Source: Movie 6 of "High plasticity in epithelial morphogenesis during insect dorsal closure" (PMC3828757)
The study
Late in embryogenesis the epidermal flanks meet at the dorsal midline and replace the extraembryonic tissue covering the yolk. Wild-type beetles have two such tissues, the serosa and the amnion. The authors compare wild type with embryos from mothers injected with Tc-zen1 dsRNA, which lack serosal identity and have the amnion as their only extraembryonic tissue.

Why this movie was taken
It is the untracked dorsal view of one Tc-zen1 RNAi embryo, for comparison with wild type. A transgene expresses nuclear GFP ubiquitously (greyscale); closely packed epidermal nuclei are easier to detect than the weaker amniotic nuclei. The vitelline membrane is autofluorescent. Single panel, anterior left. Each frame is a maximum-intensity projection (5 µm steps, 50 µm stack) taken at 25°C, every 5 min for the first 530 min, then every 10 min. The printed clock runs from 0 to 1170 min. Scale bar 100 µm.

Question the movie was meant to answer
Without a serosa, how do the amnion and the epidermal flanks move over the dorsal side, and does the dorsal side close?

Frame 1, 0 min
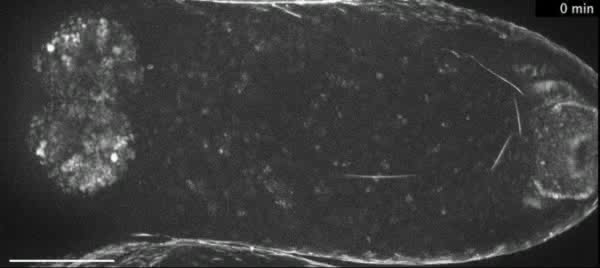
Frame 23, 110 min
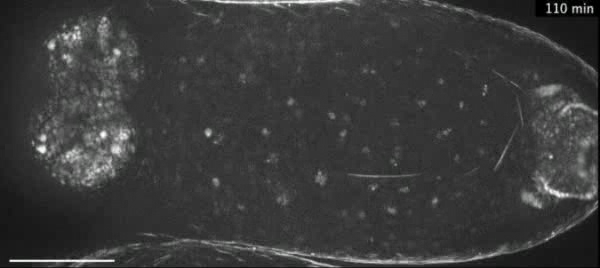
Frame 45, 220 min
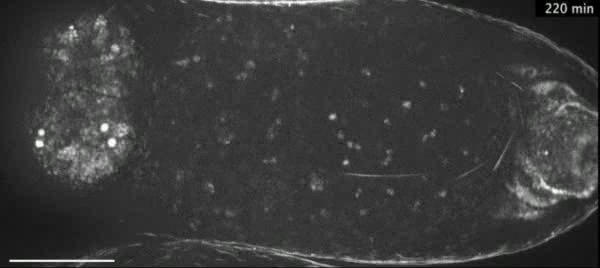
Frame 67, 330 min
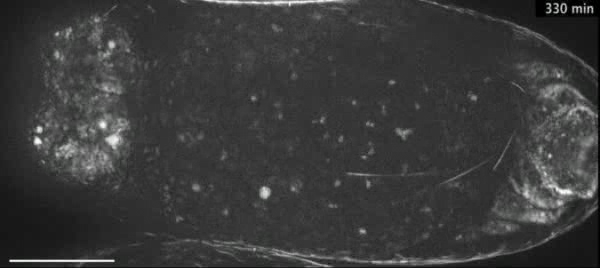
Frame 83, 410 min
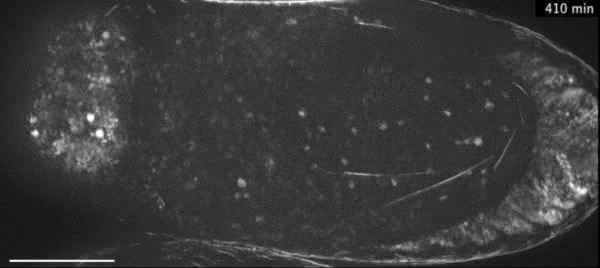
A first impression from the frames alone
The switching looks rhythmic, about every 70-75 min, and coincident between left and right counterparts. Seen in the sampled frames: the body nearer the midline in one lobe is faint or diffuse at about 20, 95, 165 and 240 min. A body in the other lobe, at roughly the mirror position, is also diffuse at those four times and sharp at most samples between. The neighbour of the first body is diffuse at about 45, 110-120, 190, 265 and 330 min, so it has a similar interval but another phase. Inference: bilaterally homologous cells may share a cell-cycle clock while adjacent cells run out of phase, as expected from lineage-specific neuroblast timing. Caution: the sheets sample every 20-25 min, so a shorter period such as about 36 min could be aliased. The regularity weakens after 240 min: at 310 min the first body is sharp while the contralateral one is faint.

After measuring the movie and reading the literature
Large head cells blink regularly, not in step
In one beetle embryo, three large cells in the head lose and regain their sharp glowing nucleus every 65-80 minutes, as repeatedly dividing cells would, but the left and right cells first thought to blink together drift apart.

Three tests this claim needs could not be run: a chromosome or envelope marker for mitosis, a lineage marker for cell identity, and left-right phase in a second embryo. What follows is what the pixels show.

The first reader saw bright bodies in the head of a Tc-zen1 RNAi embryo turn diffuse and sharp about every 70-75 min, together on left and right. At the full 5 min rate the rhythm is real in 3 of 6 bodies. A goes diffuse at 90, 165, 240, 315 and 390 min; B and C have fitted periods near 70 min. Two front bodies are slower and uneven, 90-125 min, and one fades without a usable period. When A, B or C is diffuse its centre dims and the surrounding ring brightens, so signal spreads rather than leaving focus. Head texture elsewhere does not blur with them, and 13 of 14 bright segmental dots stay steady, though later in the movie.

One wild-type body cycles with five onsets 72-84 min apart by the printed clock, then shows none for about 140 min. In two further embryos a single body gives only one interval, 60 and about 104-112 min. Cycling therefore occurs without zen1 RNAi, but a common period across embryos is not established.

Repeated division of large progenitors, probably neuroblasts, fits best: nuclear GFP escapes when the envelope opens and returns to one large nucleus. Small bodies lie beside B late on. The diffuse phase is long for mitosis, and daughters are not resolved.

The left-right claim fails as stated: 0 of 2 candidate pairs stay in step. A and C start together, but onset lags grow 5, 10, 15, 20, 30 min and overlap falls from 0.69 to 0.08; overall it is no better than shifted traces. By rough distance from the midline, C mirrors B instead. B and C never overlap and keep a 25-35 min lag over six cycles. That could mean lineage-set length with free phase, but any two cells of equal period would do this, and same-side neighbours A and B correlate almost as well at their own lag (0.78 against 0.84).

The source text and supplement, searched by keyword, and Figs 1, 2 and 4 do not report it; Figs 3, 5, 6 and 7 were not viewed. Repeated neuroblast division is known from cultured fly cells. What remains new is a small set of interval and phase measurements in an intact beetle head.

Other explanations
1) Whole-frame blur or focus: rejected; neighbours are in opposite states in the same frame, weak correlation with head sharpness. <3%.
2) Nuclei moving in and out of the 50 µm stack: disfavoured by outward spread and independent neighbours. About 6%.
3) Apoptotic or engulfed bodies: disfavoured by 5-6 recoveries in A, B, C; D, which fades, could be one. About 3%.
4) Reporter import/export or nuclear migration without division: not excluded with nuclear GFP alone. About 6%.
5) Left-right synchrony: contradicted by A-C drift and by B-C never overlapping (0 of 2 pairs). Similar periods starting close together suffice: one random phase lies within 7.5 min of another 21% of the time.
6) The B-C lag is chance: two cells of nearly equal period keep any starting lag. Lagged correlation is B-C 0.84 but also A-B 0.78 for same-side neighbours, so B-C is not clearly special. No test separates this from homology; probably the default.

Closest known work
Nearest opened: PMC3832664, cultured Drosophila larval neuroblasts imaged every 3 min, dividing asymmetrically many times, with cycle length more variable over time. Same: repeated divisions timed from nuclei. Differs: fly, larval, dissociated.
PMC12055003 (opened): fixed Tribolium embryonic brain neuroblasts, large nuclei, PH3 mitoses; passages read give no cycle length.
PMC6978414 (opened): usually two mushroom body neuroblasts per hemisphere in adult Tribolium; identity here unknown.
PMC6303102 and PMC12705995: openings only; fly neuroblast timing, and Tribolium light-sheet data.
Left as new: intact-embryo intervals for three beetle head bodies (65-80 min) and their phase relations. Ten searches found no equal; older insect work lies outside this index.

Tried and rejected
First E/F traces merged onto one body; redone with fixed windows. First WT Movie 1 track lost the body (discarded) and was redone along hand-placed anchors with a wide window, which could catch a neighbour. Some WT segmental-dot tracks failed or sat on the scale bar and are not used as controls. Body D discarded after about frame 27. Movie 5 rear pair is saturated and touching: no period. Two front bodies in frames 141-161 blur 150-170 min apart, which goes against a constant 70-75 min rhythm if they are A and B; continuity through frames 113-131 could not be shown.

